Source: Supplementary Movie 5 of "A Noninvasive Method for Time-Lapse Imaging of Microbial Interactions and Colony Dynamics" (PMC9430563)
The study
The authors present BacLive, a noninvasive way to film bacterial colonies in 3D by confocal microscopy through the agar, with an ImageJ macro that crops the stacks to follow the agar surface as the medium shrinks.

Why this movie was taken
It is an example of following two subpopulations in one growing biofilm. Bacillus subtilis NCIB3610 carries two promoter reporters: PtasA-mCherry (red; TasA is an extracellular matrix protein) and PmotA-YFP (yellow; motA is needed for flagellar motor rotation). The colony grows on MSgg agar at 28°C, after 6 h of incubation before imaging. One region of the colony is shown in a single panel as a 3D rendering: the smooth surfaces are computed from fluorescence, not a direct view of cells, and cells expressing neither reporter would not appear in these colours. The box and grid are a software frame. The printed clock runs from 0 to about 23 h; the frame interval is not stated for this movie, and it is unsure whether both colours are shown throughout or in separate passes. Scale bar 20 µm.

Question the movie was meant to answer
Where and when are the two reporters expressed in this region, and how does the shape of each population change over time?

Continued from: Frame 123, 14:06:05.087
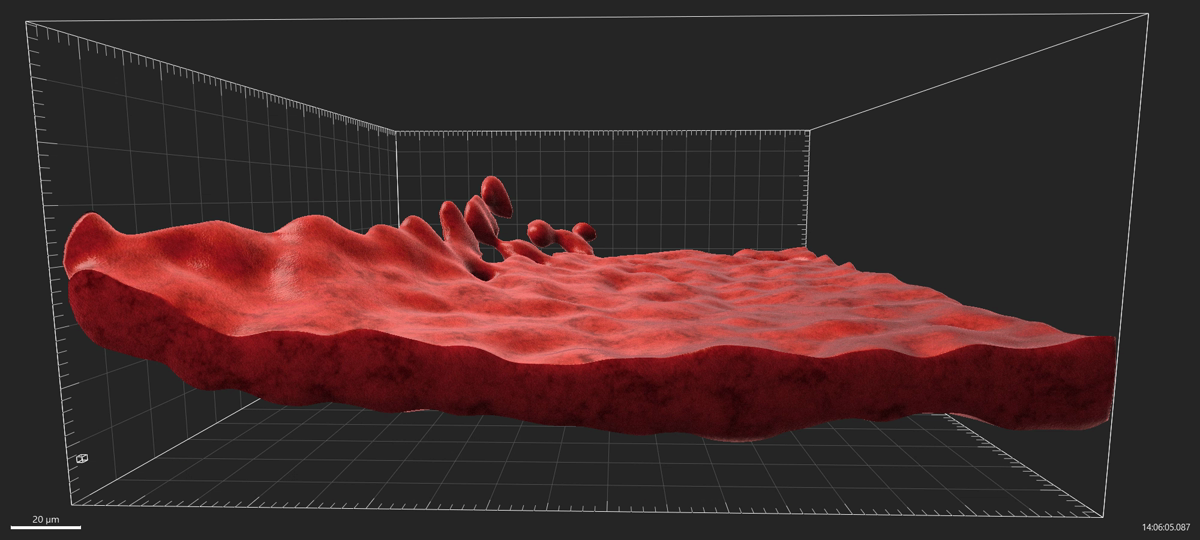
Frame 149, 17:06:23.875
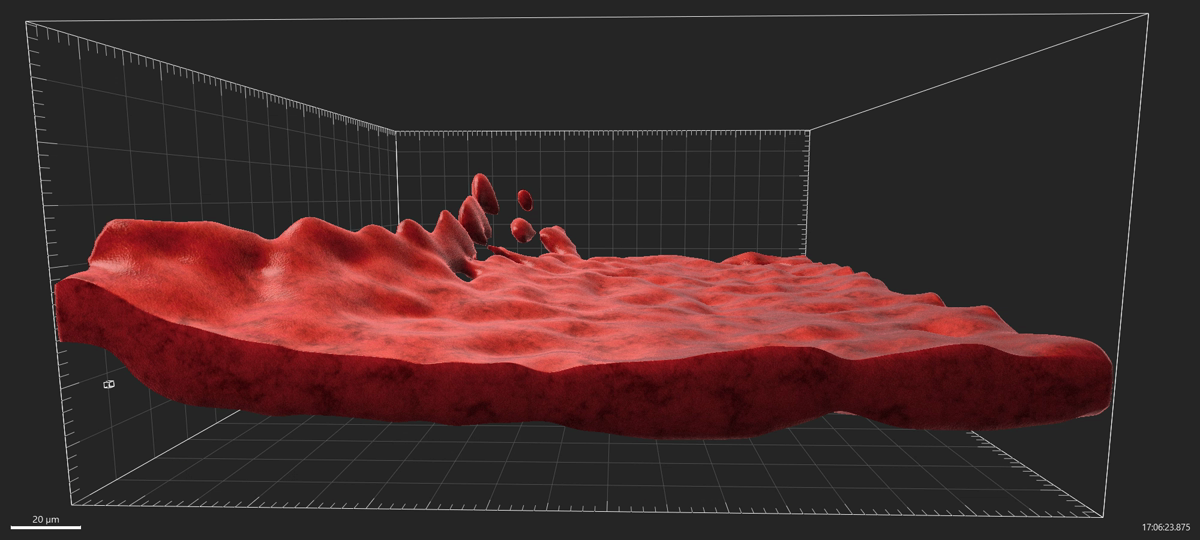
The matrix programme is no longer taking new territory; the PtasA-mCherry layer is mostly reshaping within ground it already held. The leading end meets the imaging limit again. The rear ridges and hole shift several micrometres toward the former motile side, by unequal amounts, while the near-face relief stays in place to within about 1 µm. Drift of the whole sample cannot explain that difference, so the ridged rear of the sheet is probably moving locally. In the companion rendering these ridges lie against a steep wrinkle whose crests are closing toward each other, which could draw them together.

Most of the near face keeps roughly its thickness. Its small vertical steps repeat regularly from volume to volume and so probably come from surface tracking, not settling.

The leading end still changes locally. Its cut face deepens until about 16:03, then thins slightly, while the hump I described as persisting flattens by 15:36 and a notch opens behind the face. Carriage past the limit, or signal near threshold, could explain this better than steady filling from above.

Most rear patches persist, though one separates and a low one comes and goes, so tasA expression there remains patchy. No PmotA-YFP returns.

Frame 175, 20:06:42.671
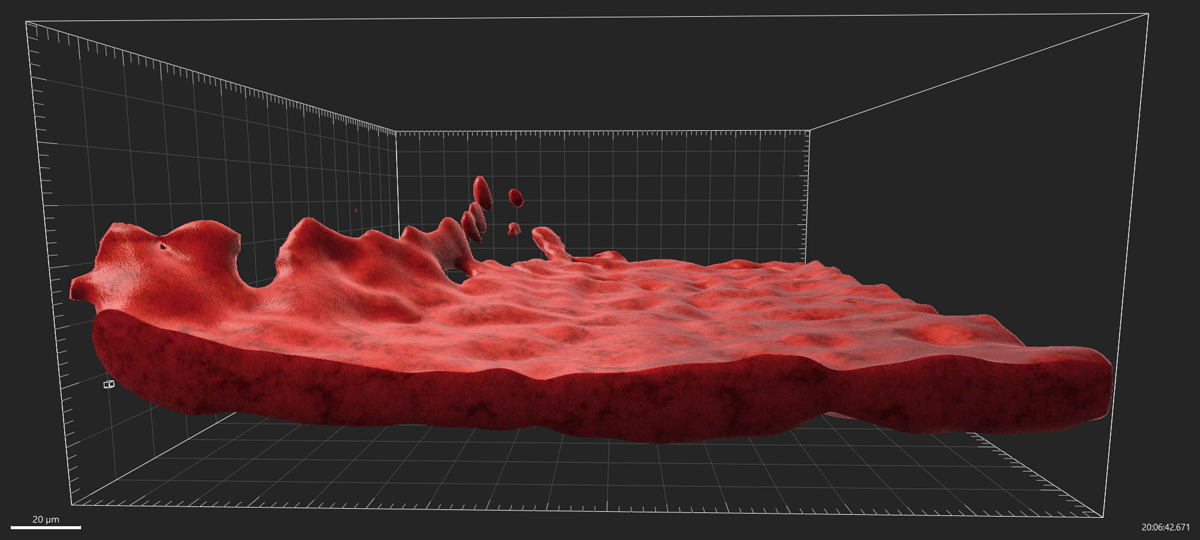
The matrix programme holds its territory, but the detectable population is now being lost locally at its thin leading margin. The raised PtasA-mCherry sheet behind the near face gains a small hole by 18:08, which widens, breaks through the upper rim by 19:38 and is a deep notch at 20:06, with a second pinhole beside it. The ridges on either side stay nearly in place, so signal loss in the thinnest part is likelier than the sheet being pulled apart by large movements. The companion rendering places this ridged margin against the wall of a steep wrinkle whose crests are drawing closer, so local strain or thinning along the fold could contribute. mCherry is normally stable, so cells there may be diluting it after tasA expression falls, lysing, or simply dropping below threshold as the sheet thins. In another strain, dead cells accumulate beneath colony wrinkles [PMC10661151], but nothing here reports death.

The thin tongue at the near-face end also withdraws about 10 µm, leaving a blunt, rounded end while a small lobe behind it still reaches the limit. No shared sideways shift accompanies this, so carriage past the limit no longer explains that end well.

The main layer thins slightly, by less than a tenth, and rear patches mostly shrink. No PmotA-YFP returns where matrix signal fades, so these cells show no switch back to motility.

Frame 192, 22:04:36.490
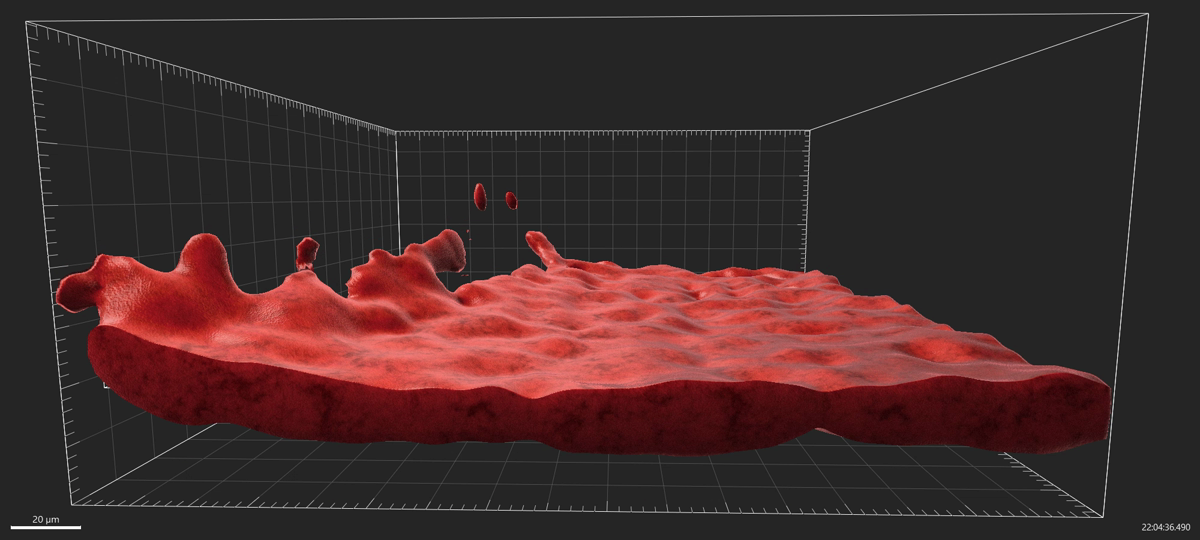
The matrix programme is still losing detectable cells at its raised leading margin, while the main layer holds. In the PtasA-mCherry sheet behind the near face, the earlier pinhole has opened through the rim by 20:48, and the lobe beside it then narrows into a finger. The neighbouring ridge repeats the sequence: a hole at its base by 21:43 breaks through by 22:04, leaving its former crest as an isolated fragment at nearly the same place. This supports signal falling below threshold where the sheet is thinnest, rather than wholesale displacement or drift. Cells there may be diluting mCherry after tasA expression drops, or lysing; sheet thinning alone could also do it. The losses lie along a wrinkle that continues to close in the companion rendering, so mechanical thinning in the fold is a real alternative to a change in gene expression.

Loss is not uniform, since the small lobe at the imaging limit enlarges. The near-face layer keeps a similar thickness and its relief stays in place; its small vertical steps still follow the regular pattern of tracking corrections, so they do not show settling. Several rear patches shrink away, leaving two detached ones. No PmotA-YFP appears in the gaps, so a return to motility remains unsupported.

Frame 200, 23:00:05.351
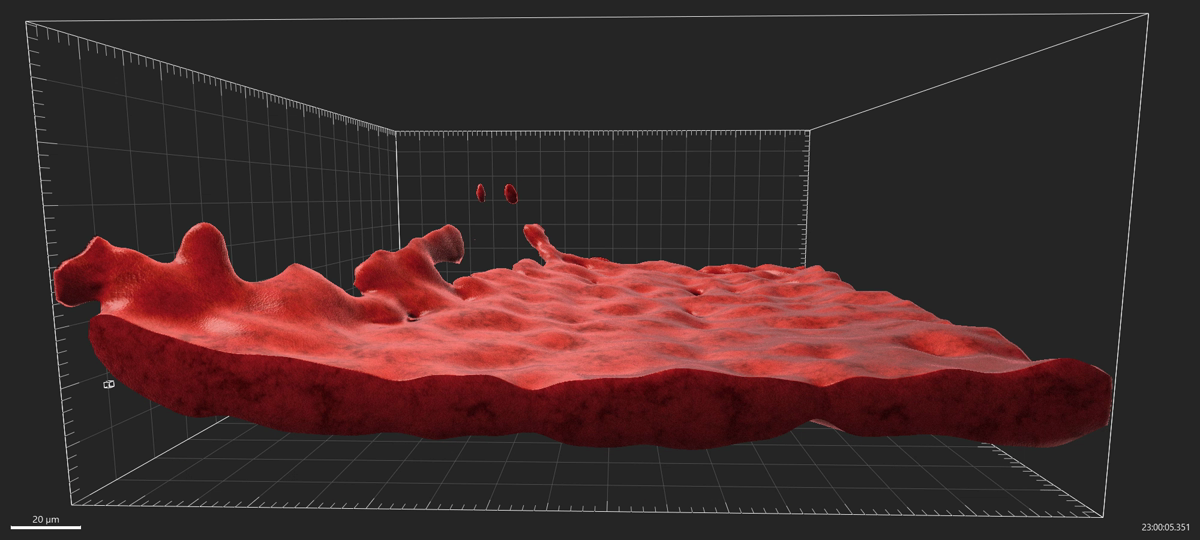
The matrix programme ends the movie holding its territory, while a few cells at its raised leading margin still drop out of view. The isolated PtasA-mCherry fragment is gone by 22:32, completing the sequence of a hole at the base, an isolated crest and then loss. A small hole now appears at the base of the next, hooked ridge. This supports local signal falling below threshold, through dilution after tasA expression drops, thinning or lysis. The lobe at the imaging limit keeps enlarging, so the margin is not simply dying back, and of the two detached rear patches one shrinks while the other grows slightly.

The whole layer rises about 2–3 µm without changing shape, as it has done between each pair of abrupt drops, so this is a tracking correction rather than a movement of the biofilm. In the companion rendering, the crests of the wrinkle beside this margin now almost meet, so the margin that is perforating lies where the biofilm is most sharply folded.

No PmotA-YFP returns. Bright motility expression therefore faded first, with bright matrix expression spreading later from the opposite side, but conversion of individual cells was never shown.

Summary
In *B. subtilis* biofilms, other work shows that SigD drives motility genes such as motA, while Spo0A and SinI relieve SinR repression of tasA and SlrR–SinR shuts motility down. Here, PmotA-YFP cells first formed a continuous mass across much of the region (0:00). That population narrowed to a mound by 5:32, broke its neck by 8:05 and was undetectable by 10:03, probably through motA shutdown and YFP dilution. PmotA-YFP stayed visible to 23 h in the authors' leading-edge movie, so the loss is probably local rather than bleaching.

Bright PtasA-mCherry appeared only in brief, small patches before about 3:35, then spread from the opposite side. Its front extended high in the volume first, filled in below and reversed temporarily around 8:05. It reached the imaging limit by about 11:05. In the authors' companion rendering of the same volume, the upper boundary of the cells with neither reporter steps up along with the front, so a thickening, moving lobe probably contributes alongside cells crossing threshold. The layer then moved roughly 15–20 µm toward the former motile side (10:31–12:01) and slowed, as that boundary folded into a steep wrinkle there. From about 14:00 the layer mostly held its territory, while the margin beside the wrinkle perforated from 18:08 to 23:00. Detectable expression therefore moved from motility to matrix, but individual cells were not tracked.

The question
The movie answers this partly. PmotA-YFP is expressed first, low in the volume on one side, and changes from a broad slab (0:00) to a mound (5:32), a remnant (8:33) and nothing detectable (10:03). PtasA-mCherry takes hold from the opposite side after 3:35, becomes an upper wedge (5:32), then a broad, ridged layer (8:33, 17:06) that persists with a ragged margin at 23:00. The bright populations coexist for hours, with mCherry mainly above YFP. Their separation depends on threshold: the companion rendering, with an apparently more sensitive mCherry surface, shows mCherry patches on top of the motile mass from the start.

The sequence and shapes of bright reporter are clear to within the 30-minute spacing of the volumes. Switch-on times and cell fates are not: surfaces depend on thresholds, reporters outlast promoter activity, and small vertical movements mostly follow tracking corrections.

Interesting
First, a zone without bright reporter separates the populations at 5:32. The companion rendering fills it with cells expressing neither reporter, so it is occupied biofilm. Whether those cells are between programmes, in a third state or merely dim is unknown. A constitutive reporter and single-cell tracking would test this.

Second, the matrix front repeatedly advances high in the volume before filling below. In another strain, motile cells lie tucked beneath matrix producers [PMC10661151], and in the leading-edge movie the colony rests as a dome on the floor of the box, so "up" is probably away from the agar. Oxygen or nutrient gradients might set that order, but the overhanging step makes sheet movement an equal candidate. My confidence in the cause is low. Oxygen manipulation and fiducial beads could separate local induction from movement.

Third, the raised margin perforates after 18:08 without YFP returning, beside a closing wrinkle, while the main layer persists but thins by roughly a fifth from 10:31 to the end. Cells may stop tasA expression, lyse or be thinned by the fold; in modelling, continued slowing of growth first activates and then represses matrix genes [PMC10134886], and dead cells gather beneath wrinkles in another strain [PMC10661151]. I am moderately sure the loss is local. A death stain, a sporulation reporter and raw fluorescence at several thresholds would distinguish these.

